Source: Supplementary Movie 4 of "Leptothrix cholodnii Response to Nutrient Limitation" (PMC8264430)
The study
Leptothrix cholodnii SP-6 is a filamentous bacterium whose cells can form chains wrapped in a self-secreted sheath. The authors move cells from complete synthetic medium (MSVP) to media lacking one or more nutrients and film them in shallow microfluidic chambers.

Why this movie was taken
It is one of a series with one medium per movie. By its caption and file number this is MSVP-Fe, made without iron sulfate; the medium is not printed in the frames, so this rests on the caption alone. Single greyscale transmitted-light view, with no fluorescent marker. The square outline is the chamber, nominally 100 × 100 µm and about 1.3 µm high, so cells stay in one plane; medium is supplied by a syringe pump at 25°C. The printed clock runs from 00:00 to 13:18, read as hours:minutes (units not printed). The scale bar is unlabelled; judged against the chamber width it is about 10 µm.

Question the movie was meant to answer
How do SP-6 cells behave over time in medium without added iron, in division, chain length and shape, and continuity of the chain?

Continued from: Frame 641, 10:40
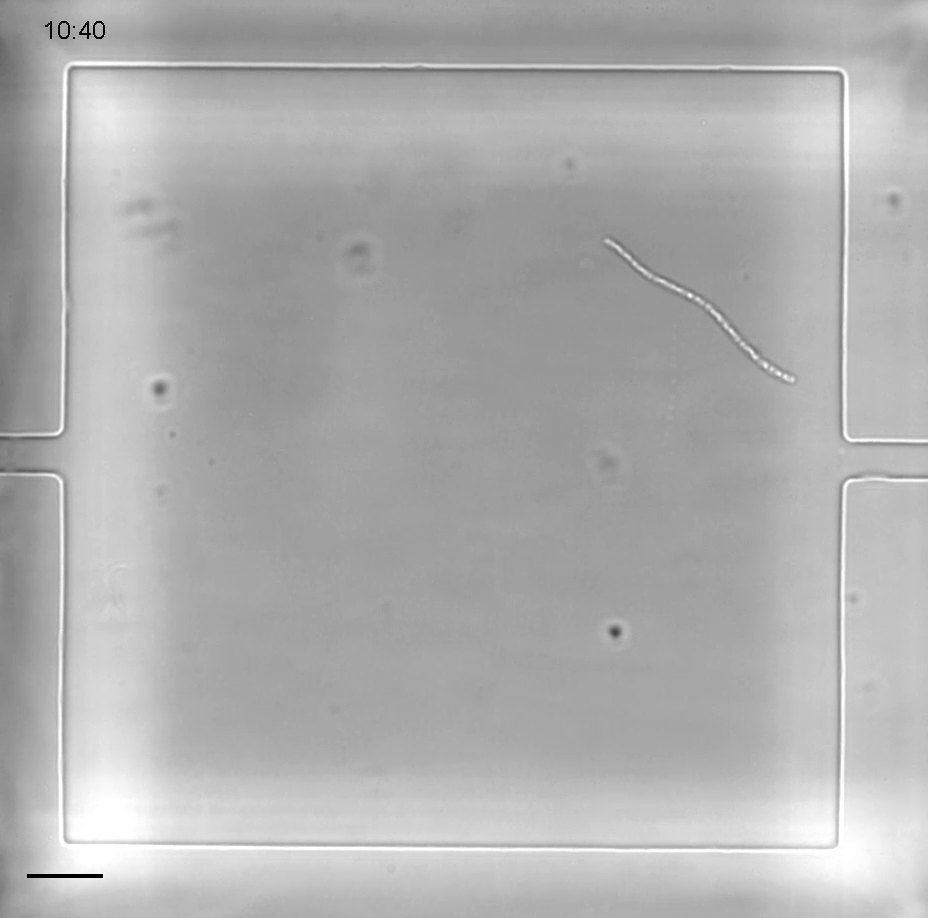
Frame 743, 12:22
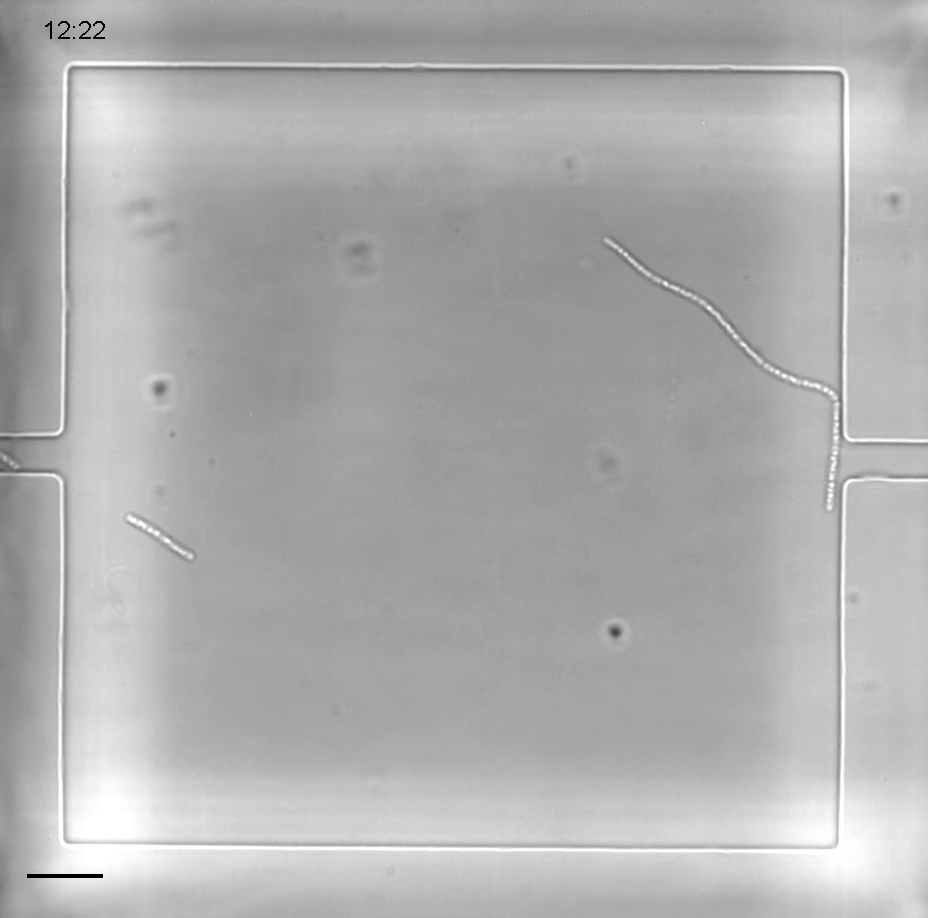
The filament keeps growing exponentially, and the chamber wall only redirects it. Its contour lengthens from about 31 to 51 µm in 102 minutes, a doubling time of roughly 2.4 hours. The free end meets the side wall around 11:14 and stays pressed there for about ten minutes while the chain lengthens. During that time the opposite pole is pushed back by about 0.4 µm, so growth is compressing the chain. The tip then bends over and surges along the wall, passing the channel mouth without entering.

After that release the old pole is no longer fixed. It is drawn about 1.4 µm forward by 11:40, returns by 11:55, and makes a second, smaller excursion around 12:10. Relief of the wall load could explain the first, while fluctuating flow on the longer chain could explain both. A faint remnant shows where the pole had been, perhaps an empty sheath end or adhesive material, though its contrast is close to the image noise. The older bends persist, so the rest of the path still guides the chain.

No break is visible. Septa now divide the chain at fairly regular intervals of roughly 4–5 µm around 11:40, consistent with continued division. Biomass is about eleven times the founder's, so trace iron uptake is plausible.

A separate chain of about 9.5 µm lies in the opposite channel at 11:58, is inside the chamber by 12:00, then drifts and settles by about 12:10. Another enters that channel at 12:22. They are immigrants, not fragments of the resident filament.

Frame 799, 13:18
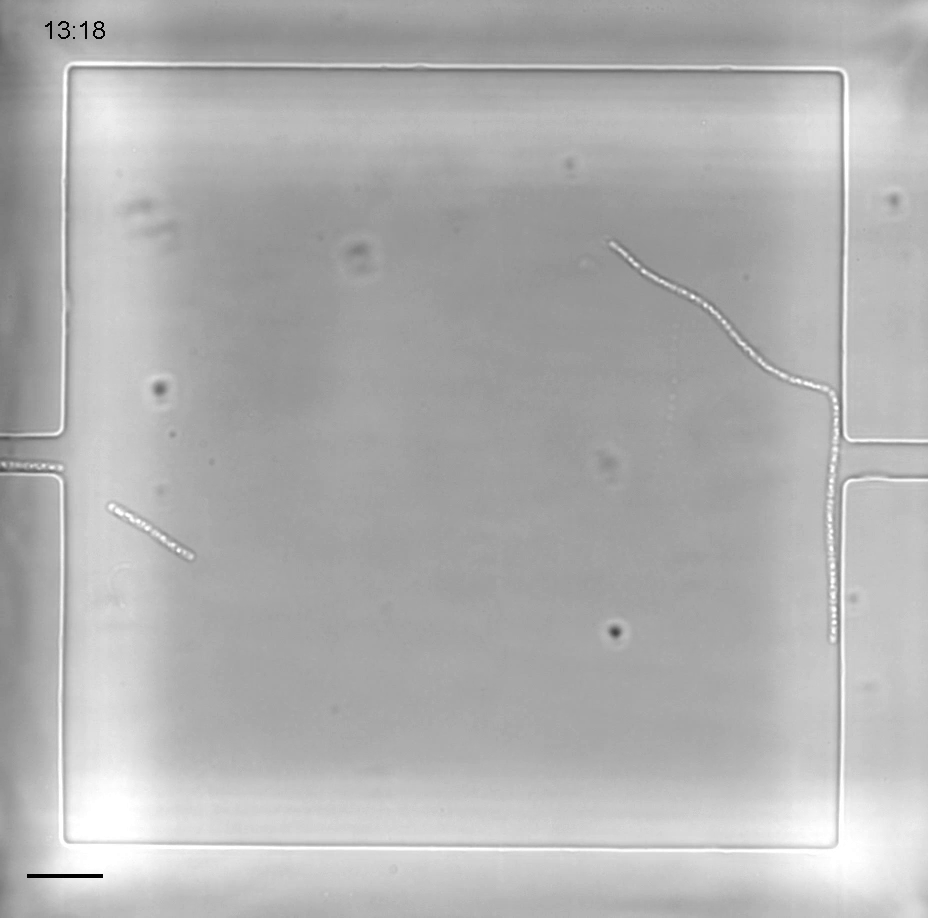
The filament is still growing exponentially as the movie ends, with no sign yet that missing iron sulfate limits it. Its contour lengthens from about 51 to 67 µm in 56 minutes, doubling in roughly 2.3 hours, and its free end pushes farther along the wall. That matches the two to two and a half hours seen in the study's complete-medium movie. The chain is about fifteen times its founder's length, so trace iron uptake is increasingly plausible, though unmeasured. From other work, SP-6 in flasks of this medium grows at first but stops earlier than with iron [PMC4929540], so a later limit would not be surprising.

The chain remains continuous at similar width. Along the wall, granules make individual septa hard to follow.

The old pole keeps shuttling along the filament's path: forward about half a micrometre by 12:40, back by 12:54, then forward by more than 1 µm at the end, again leaving a faint remnant behind. Reversals mean that adhesion there holds loosely, and fluctuating flow or tension probably moves the whole chain. Cells sliding within a fixed sheath would look similar.

The second chain grows too, from about 10.4 to 13.2 µm, a doubling in roughly 2.7 hours, by extending one end while the other holds. The chain in the channel shifts back and forth: it reaches the mouth by 12:28, withdraws, protrudes again by 12:46 and has drawn back by 13:18. Transport therefore dominates its motion.

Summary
Leptothrix builds a filament when cells elongate and divide while daughters stay end to end, normally held by a sheath of secreted nanofibrils (known from other work; no sheath is clearly resolved here). The founder, a rod of about 4.5 µm, barely grew for two hours. It nevertheless narrowed steadily at midcell and showed a sharp septum by 03:54. The two daughters lengthened to about 7.4 µm together by 05:34. The outer daughter divided from about 06:10 and the anchored one from about 07:45, while growth quickened to a doubling time of 2.2–2.4 hours. The chain reached 31 µm at 10:40, met the wall at 11:14, was pressed against it, then turned along it and reached about 67 µm at 13:18.

One pole stayed nearly fixed until wall contact, probably by adhesion, so growth of both halves pushed the opposite end outward. Afterwards that pole shuttled by up to about 1.4 µm. Another chain came in through the channel at about 11:58–12:00, and a further one moved back and forth in the channel. Inherited reserves or trace iron probably supported growth, but neither was measured.

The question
The movie answers for about 13 hours. Without added iron, this lineage lagged and then grew about fifteen-fold with no late slowdown. Division continued: three septa can be followed (from the first hours, 06:10 and 07:45), later gaps suggest about seven or eight cells of around 4 µm by 10:40, and there is no sign of filamentation by arrest. The chain stays narrow and shows no visible break, bending without fragmenting.

In the study's complete-medium movie, two chains grew from the first hour and reached the same doubling time, two to two and a half hours. Iron omission thus leaves the steady rate unchanged here; whether it caused the long lag can't be told from one founder. In flask cultures from other work, SP-6 without iron sulfate grew at first and still made thin sheaths, but stopped by day 2 while cells with iron kept growing through day 3 [PMC4929540]. The movie is probably too short to reach that limit, and it cannot show that iron is dispensable.

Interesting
The founder divided before it grew appreciably (00:00–03:54). It may have completed a cycle begun in complete medium, using chromosomes already copied. I am moderately confident; labelling FtsZ and DNA across transfers to complete and iron-free media would test this.

Bright granules became prominent by 07:18, as growth accelerated. They could be polyhydroxybutyrate. Bright spots also appear in the complete-medium chains, so they need not reflect missing iron; their identity is a guess. Nile red staining with and without iron, plus a mutant lacking the polymer synthase, would test both.

The filament slides along a persistent curved path: the bend about 8 µm from the anchored pole stays put while the first septum is carried past it. After wall contact the pole repeatedly draws forward and returns, leaving a faint remnant when it withdraws (11:40, 13:18). Cells may move within a surface-bound sheath, or the whole chain may follow an adhesive track under fluctuating flow. I am fairly sure of the path and the shuttling, unsure of the mechanism. Labelling sheath and cells separately, including in a sheathless mutant, and recording the pump flow, would distinguish them.

